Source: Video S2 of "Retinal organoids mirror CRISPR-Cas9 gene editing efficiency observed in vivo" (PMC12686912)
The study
The authors design guide RNAs against the human RHO gene, screen them in the human cell line HEK293T, and compare delivery of CRISPR-Cas9 tools in cell culture, human retinal organoids and mouse retinas.

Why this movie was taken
It follows lipofection in a flat, two-dimensional culture. HEK293T cells were plated in a 24-well plate and, 24 h later, given Cas9 protein fused to GFP, complexed with guide RNA (ribonucleoprotein, RNP) and mixed with Lipofectamine 2000. Green is the GFP on Cas9, so it marks the RNP/Lipofectamine complexes; the cells are seen in the grey transmitted-light image and carry no stated fluorescent label. Single panel, epifluorescence microscope, 20x, 37°C and 5% CO2. One image every 15 min; the printed clock runs from 0h45m to 42h0m, counted from lipofection. Scale bar 50 µm. A separate movie shows non-transfected cells.

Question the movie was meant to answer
How do the green complexes and the cells behave over time, and how do they relate to each other in position and number?

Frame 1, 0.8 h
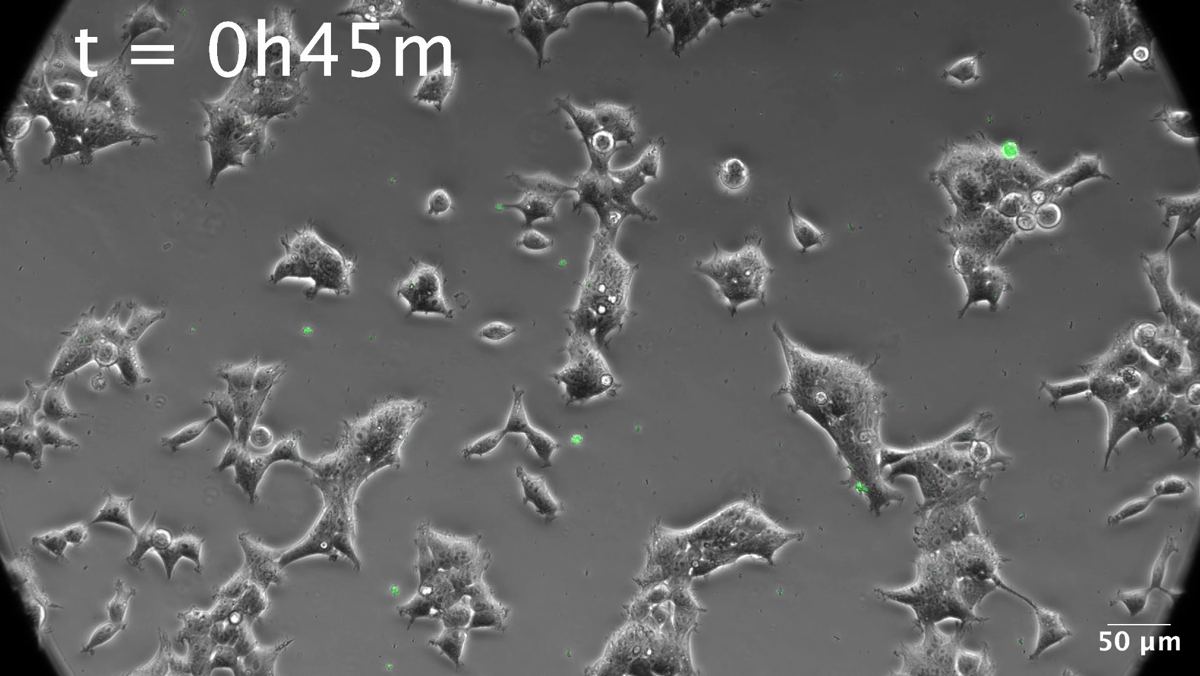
HEK293T cells, an adherent human line that grows as patchy islands, are meeting Cas9-GFP ribonucleoprotein packed with cationic lipid. Free Cas9 RNP crosses membranes poorly. In lipofection generally, complexes settle, stick to the negatively charged cell surface, are endocytosed, and must escape the endosome before Cas9 can enter the nucleus and cut; most cargo is usually lost in lysosomes. The movie can test the early steps, contact, capture and persistence, alongside cell growth and health. GFP reports where Cas9 protein is, not whether it has escaped or edited RHO.

At 45 minutes delivery has barely begun. The cells are well spread in small islands with spiky, adherent edges and much free substrate, so they have room to divide and migrate; the few round, bright ones could be mitotic, loosely attached or dying. Cas9-GFP is confined to sparse, uneven puncta, probably lipid-RNP aggregates. Many lie on bare substrate, while a few touch cells, including one at the tip of a thin protrusion and faint ones over cell bodies, where bound and internalised complexes look the same. One much larger, round GFP-positive body sits at an island's edge, perhaps a big aggregate or a dead cell coated with complexes. No cell shows diffuse or nuclear GFP.

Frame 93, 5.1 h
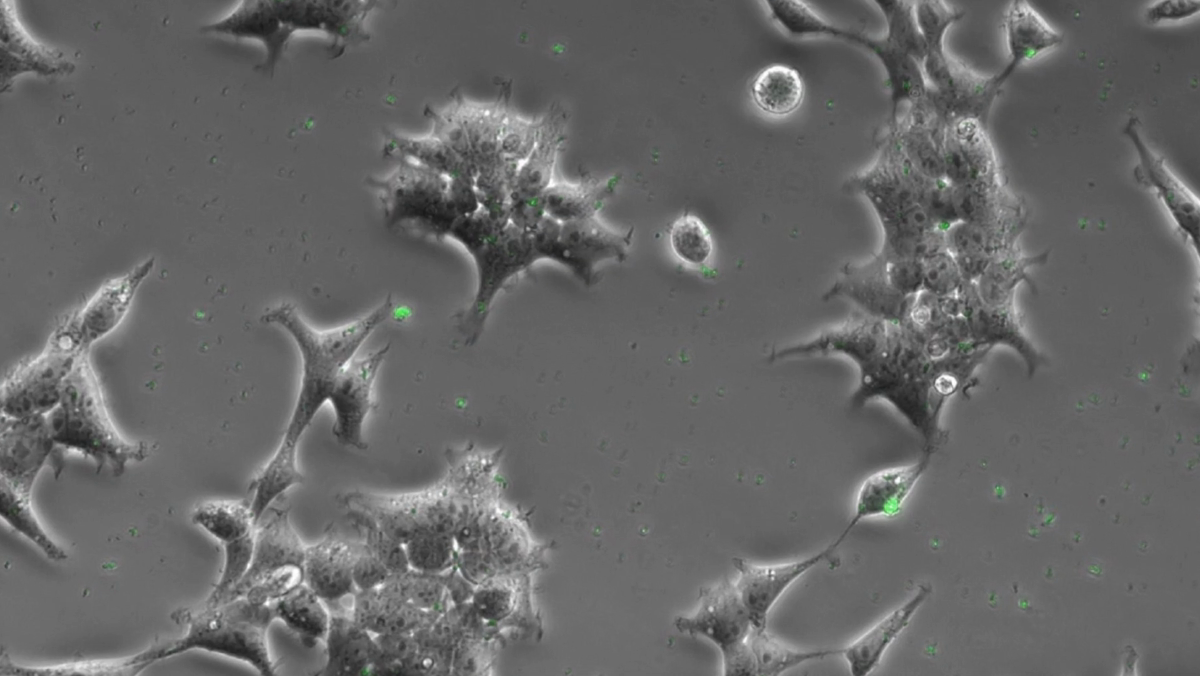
HEK293T cells are collecting Cas9-GFP complexes in two ways: complexes settle on them, and they move into complexes. Detectable GFP sites rise from about 24 at 0h45 to about 80 by 4h45, on cells and on bare substrate alike, which fits sedimentation. Contact adds to this. The complex at the tip of a thin protrusion at 0h45 is drawn in to that cell's margin by 1h15, and a small round cell reaches a fixed complex by about 1h15 and carries it off. A larger complex stayed fixed on bare substrate for about four hours until a thin cell, stretching between two islands, reached it; by 5h15 it lies against that cell's body. Another stationary complex now meets the tip of a neighbour's protrusion.

Puncta also accumulate over islands, which spread and fuse; two neighbours merged around 4h. The large GFP-positive body moved from its island's edge to its interior and remained there, so it is carried with the cells. Capture is clear, but surface-bound and endocytosed cargo still look alike. GFP stays punctate, with no visible nuclear or diffuse signal, so any released Cas9 is below detection.

One flat cell rounded up by 3h30 and has not visibly divided, so mitosis or detachment remains possible.

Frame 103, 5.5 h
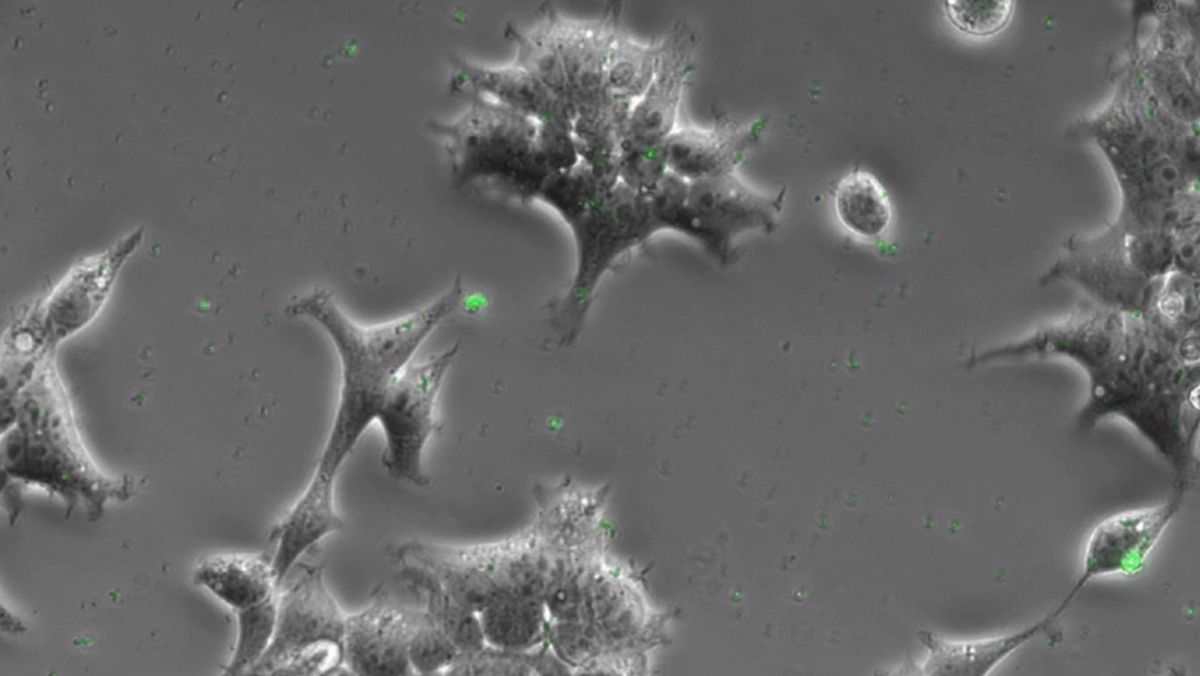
The HEK293T cells show no resolvable biological change here. Every island edge, protrusion and Cas9-GFP punctum keeps its place relative to its neighbours while the view magnifies, so this is probably one held time point rather than 25 minutes of cell life. The stillness therefore says nothing about how fast cells move or take up complexes.

The closer view does sharpen the state of delivery at about five hours. The large complex at the protrusion tip sits just beyond the cell's edge, so it is touched at most, not engulfed. The bridging cell's complex overlaps one side of its body as a clumped patch, still possibly on the surface. Smaller puncta lie over island cells and along their spiky edges, where adherent protrusions probably trap settled complexes. Many others remain on bare substrate, and Cas9-GFP shows no visible nuclear or diffuse signal.

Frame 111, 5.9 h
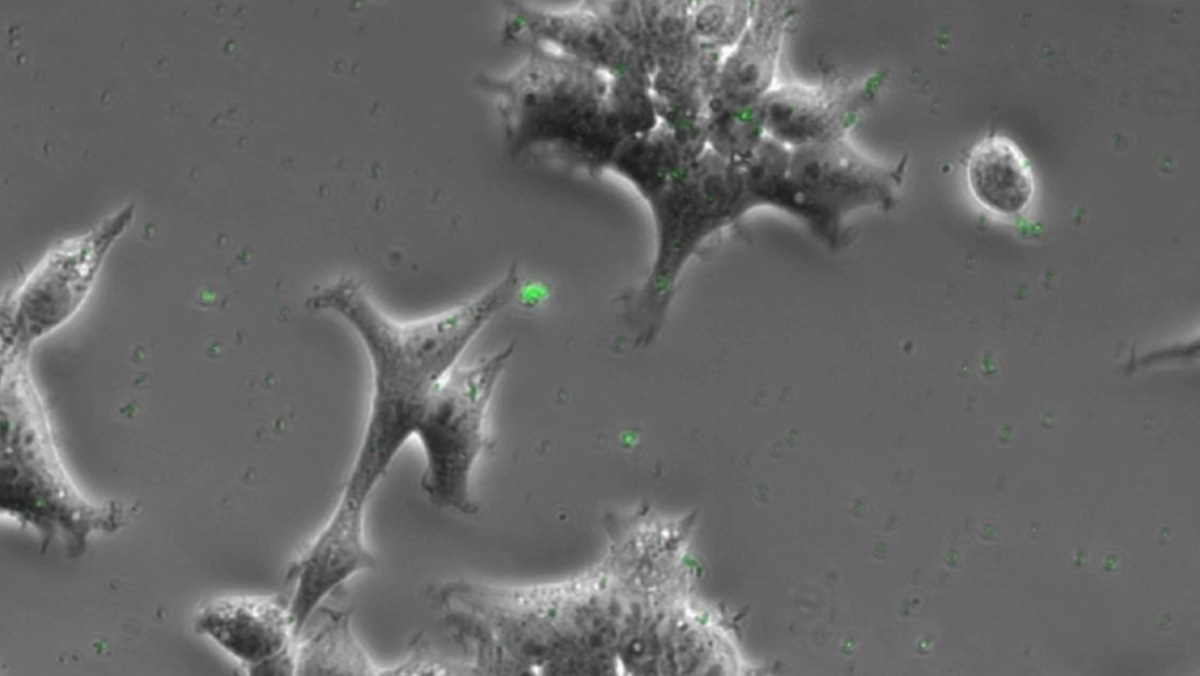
The HEK293T cells again show no resolvable change. Every cell edge, protrusion and Cas9-GFP punctum keeps its place relative to its neighbours as the view closes in, so this is most likely still the same held time point, and it gives no rate for migration, uptake or division. The rounded cell's unchanged shape therefore cannot help decide between mitosis and detachment.

The enlargement does show where cargo sits. The big complex still lies just outside the tip of the forked cell's protrusion, at most touching it. In the nearby island, puncta lie over cell bodies as well as on outer protrusions, including one at the neck of a fan-shaped, probably adhesive extension. Complexes caught at the edge may later be carried inward, but that is not seen here. Many substrate grains have little or no GFP; they could be lipid particles with little Cas9, or debris. No diffuse or nuclear Cas9-GFP is visible.

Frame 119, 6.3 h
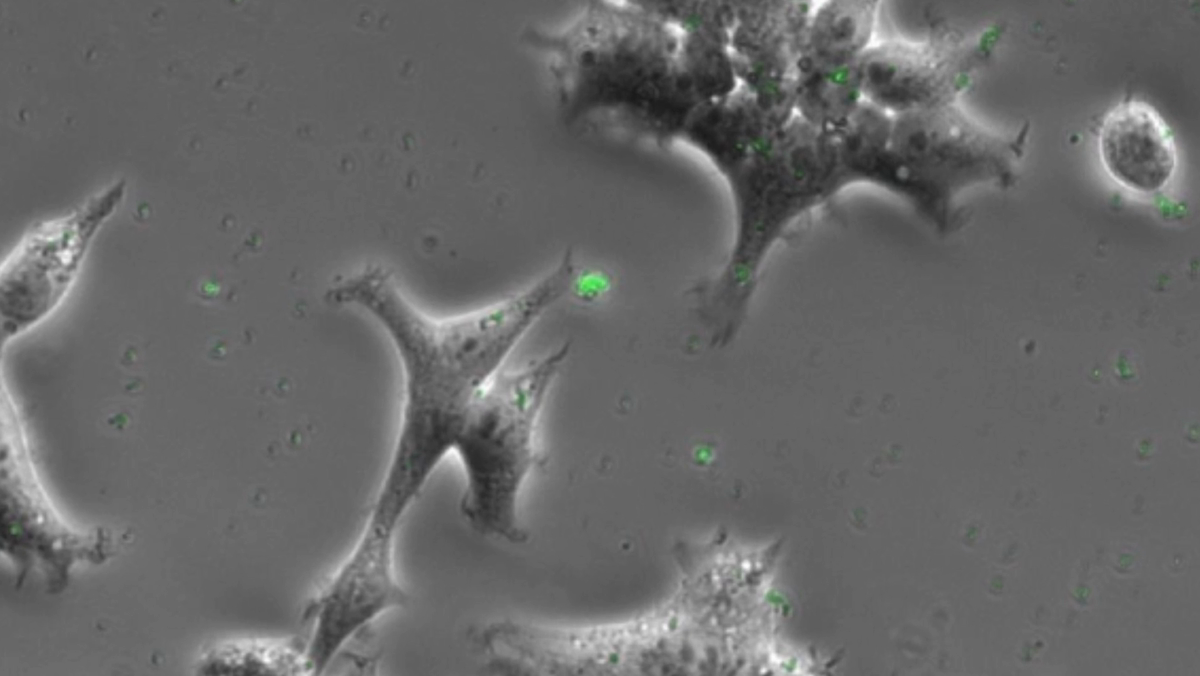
The HEK293T cells again show no resolvable change. Cell outlines, protrusions and Cas9-GFP puncta keep the same arrangement as the view enlarges, so this is most likely still the held time point from about five hours, and it gives no measure of migration, uptake or loss of cargo.

The closer view adds a little on how capture may work. The fan-shaped extension carries one complex at its neck, while another faint punctum lies on the substrate just beyond its fringe. If the fan advanced it would probably meet that complex next, but no advance is seen. The isolated rounded cell keeps short, spiky attachments and has a small cluster of complexes at its edge, so it looks tethered rather than floating free. That fits either mitotic rounding or early detachment, and its cargo may be only surface-bound. Cas9-GFP remains punctate, with no visible diffuse or nuclear signal.

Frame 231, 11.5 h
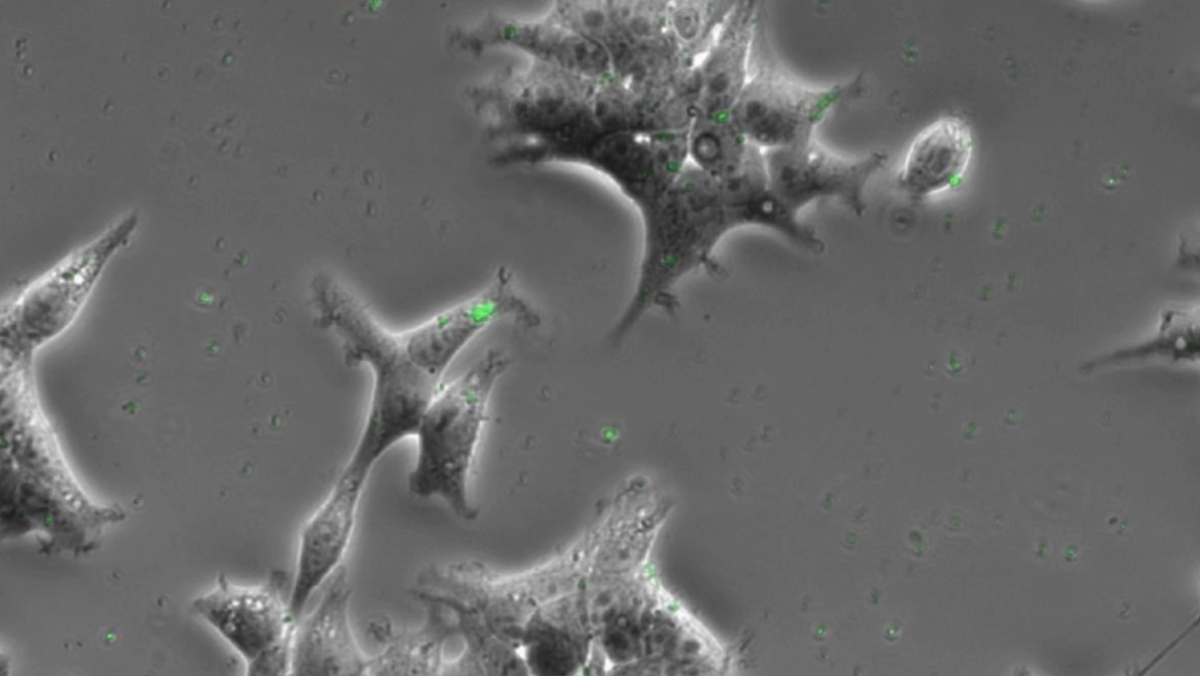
The forked HEK293T cell has now captured the large Cas9-GFP complex. The printed clock moves only from 5h15 to 5h30, which confirms that the earlier stillness was a held image. In that step the arm's tip spread into a small fan past the complex, and the complex shifted back toward the cell body relative to stationary substrate puncta. So the cell both advanced over it and drew it inward. Actin-driven rearward flow with the cargo bound to the membrane is a likely mechanism, but engulfment cannot be separated from surface carriage.

Capture does not need a persistently advancing edge: the neighbouring island's fan narrowed to a pointed tail instead of advancing as I had suggested, keeping its punctum. The isolated rounded cell shifted toward that island and elongated, with a complex still at its edge, so it is alive and motile, which weakens the detachment reading. A large round vacuole-like body appeared in the island, possibly a macropinosome. Cas9-GFP remains punctate, so escape is still unproven.

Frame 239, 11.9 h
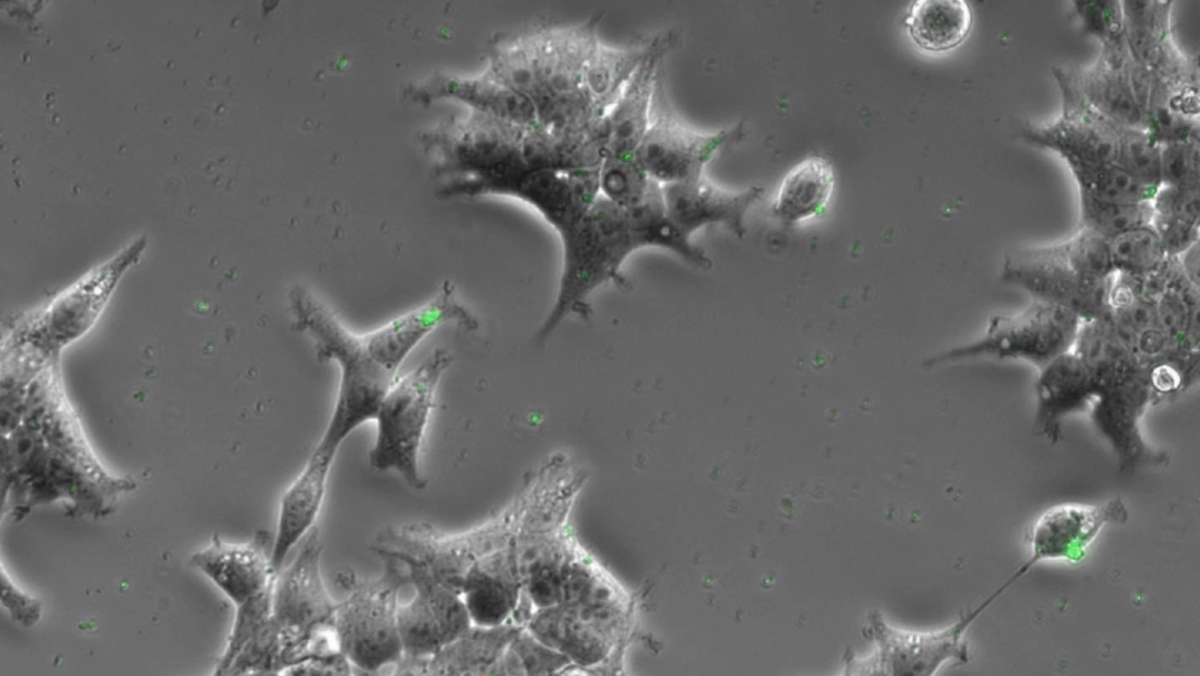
The HEK293T cells show no resolvable biological change: cell outlines, the vacuole-like body and all Cas9-GFP puncta keep their relative places as the view widens, so this is most likely still the held 5h30 image. It gives no rate for uptake, migration or division.

The wider view does show how unevenly the dose is shared. The cell carrying one of the largest Cas9-GFP loads, probably the bridging cell described earlier, has a compact body joined to its neighbour by a long, thin process and a short, broad protrusion on the opposite side. That shape suggests a cell pulling away while its rear stays tethered, but no movement is seen here. Its cargo sits at the body's margin, so it may still be on the surface. The forked cell also holds a large clump, whereas most island cells carry only small puncta or none visible. A separate round cell is undivided and has no obvious GFP, so rounding need not accompany heavy loading. No nuclear or diffuse Cas9-GFP is visible.

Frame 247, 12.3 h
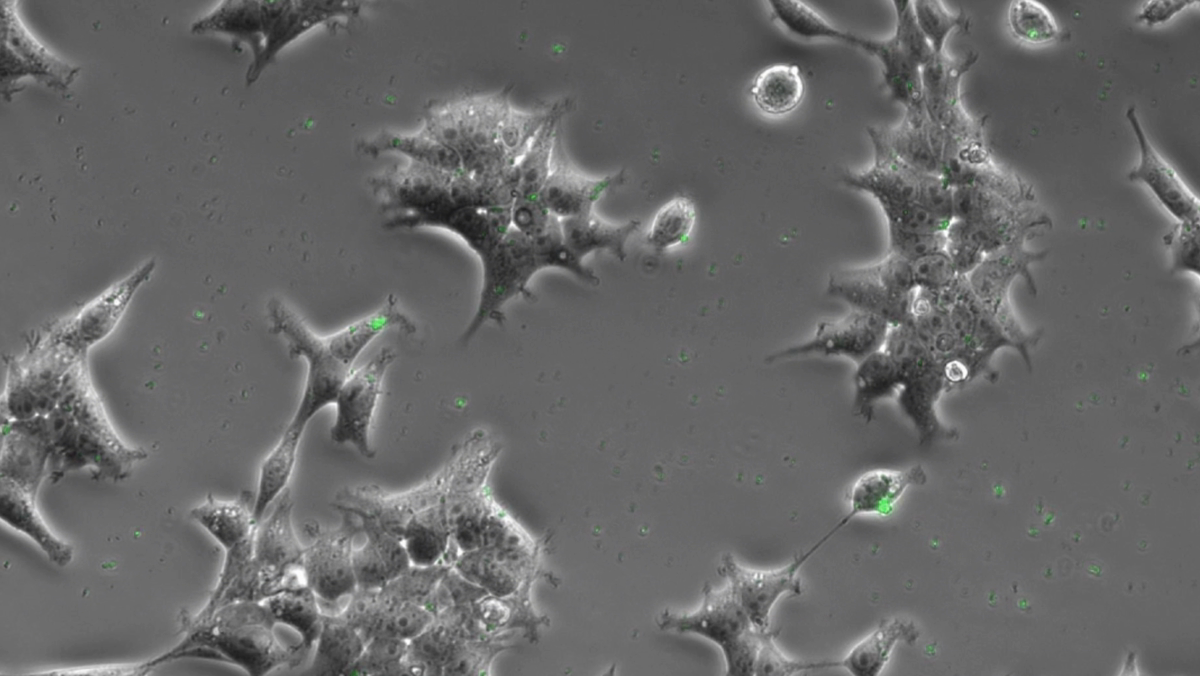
The HEK293T cells show no resolvable biological change: outlines, the vacuole-like body and Cas9-GFP puncta keep their relative places as the view widens, so this is most likely still the held 5h30 image. It gives no rate for uptake, movement or division.

The wider population puts capture in context. Many complexes still lie on bare substrate between islands, so a sizeable part of the dose remains unclaimed, and cell spreading or migration could still bring it into contact. The heavily loaded, tethered cell belongs to a small group that has a second thin link to another cell without a comparable load, so drawn-out connections need not result from heavy loading. They could be migration tethers or remnants of earlier divisions.

Most cells remain flat and attached, with no sign of widespread acute toxicity. The separate round cell has small surface blebs, which fit either mitosis or early death. Cas9-GFP remains punctate, with no visible nuclear or diffuse signal.

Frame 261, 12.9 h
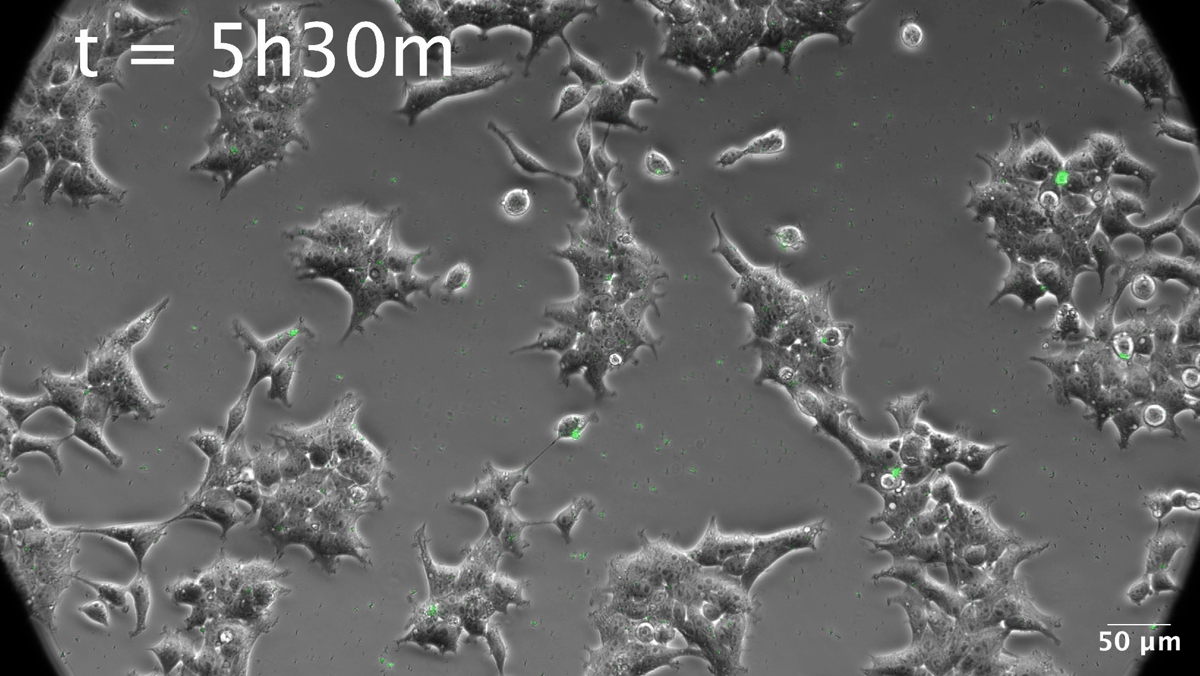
The HEK293T cells have not changed: the printed clock still reads 5h30, confirming that these last views come from a single time point, so they carry no information on uptake rate, movement or division.

The whole population shows that the uneven dosing extends across the culture. Only a few sites carry large Cas9-GFP loads: the tethered cell, the forked cell's arm, a junction in a lower island, and the large GFP-positive body, which still sits among cells inside its island. Most other cells show small puncta or none. A few large aggregates therefore probably hold much of the visible protein, so total GFP would poorly represent how many cells are dosed.

Rounded cells are scattered both within islands and alone, some with GFP at their margin and others without. Mitosis or death could explain them, and dying cells may also bind complexes, so this overlap does not show that cargo causes rounding. Most islands remain flat and attached, with no nuclear or diffuse Cas9-GFP visible.

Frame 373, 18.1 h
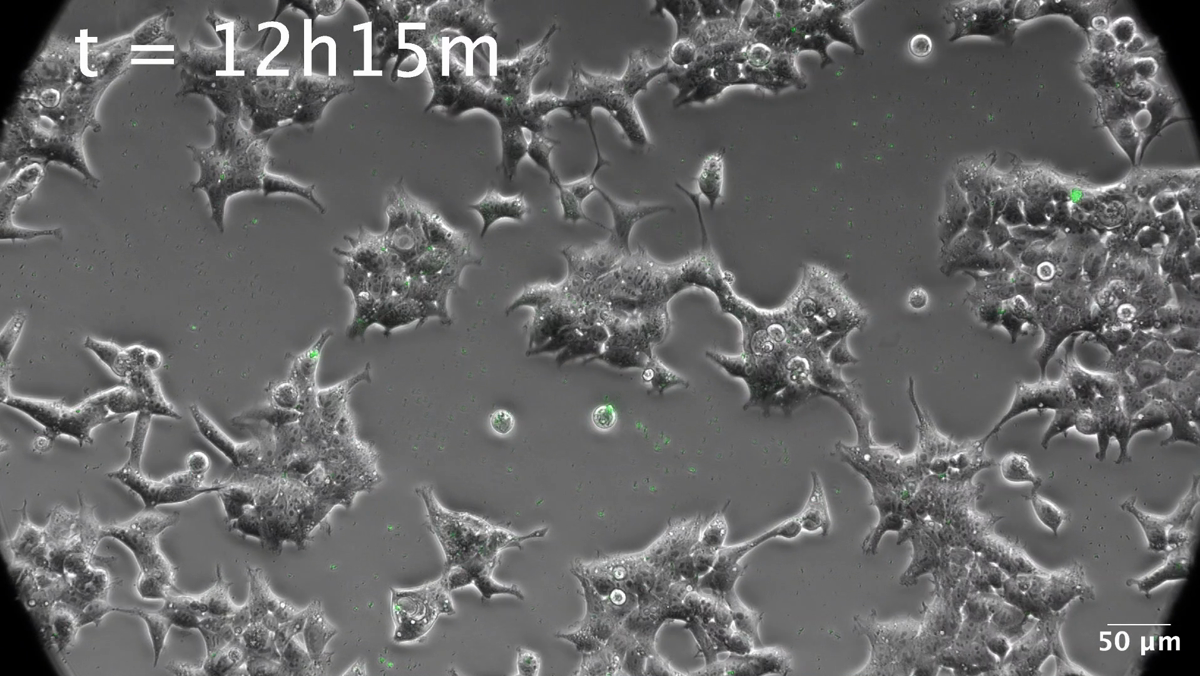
HEK293T cells are building larger, joined colonies while their Cas9-GFP cargo follows different fates. Two neighbouring islands fuse into one sheet, and the central islands become bridged, through spreading, migration and division. A cell carrying a complex rounds at 6h0 and is two cells by 6h30, with the complex in the cleft, so loading did not block division. The blebbed round cell also constricts into two by 6h30, so its rounding was mitotic; the halves then share one outline, so separation is uncertain. The large GFP-positive body stays near the sheet's edge, dimmer by about a third, and the cells around it look attached.

The forked cell's loaded arm becomes a small separate cell by 7h0 with the complex over its body, then joins the island below by about 9h30, so the inward shift did bring cargo away from the edge. The load at the lower island's junction fades between about 10h30 and 12h30, leaving faint puncta. Bare-substrate puncta keep their brightness, so bleaching fits poorly; dispersal, degradation, quenching or detachment could explain it.

The tethered cell loses both links by 6h0 and rounds. A neighbour leaves the lower island, crosses bare substrate and meets it by 8h30. At 11h0 the clump lies between the two, and by 11h30 it goes with one, so this unequal load came from contact, not inheritance. No nuclear Cas9-GFP is visible.

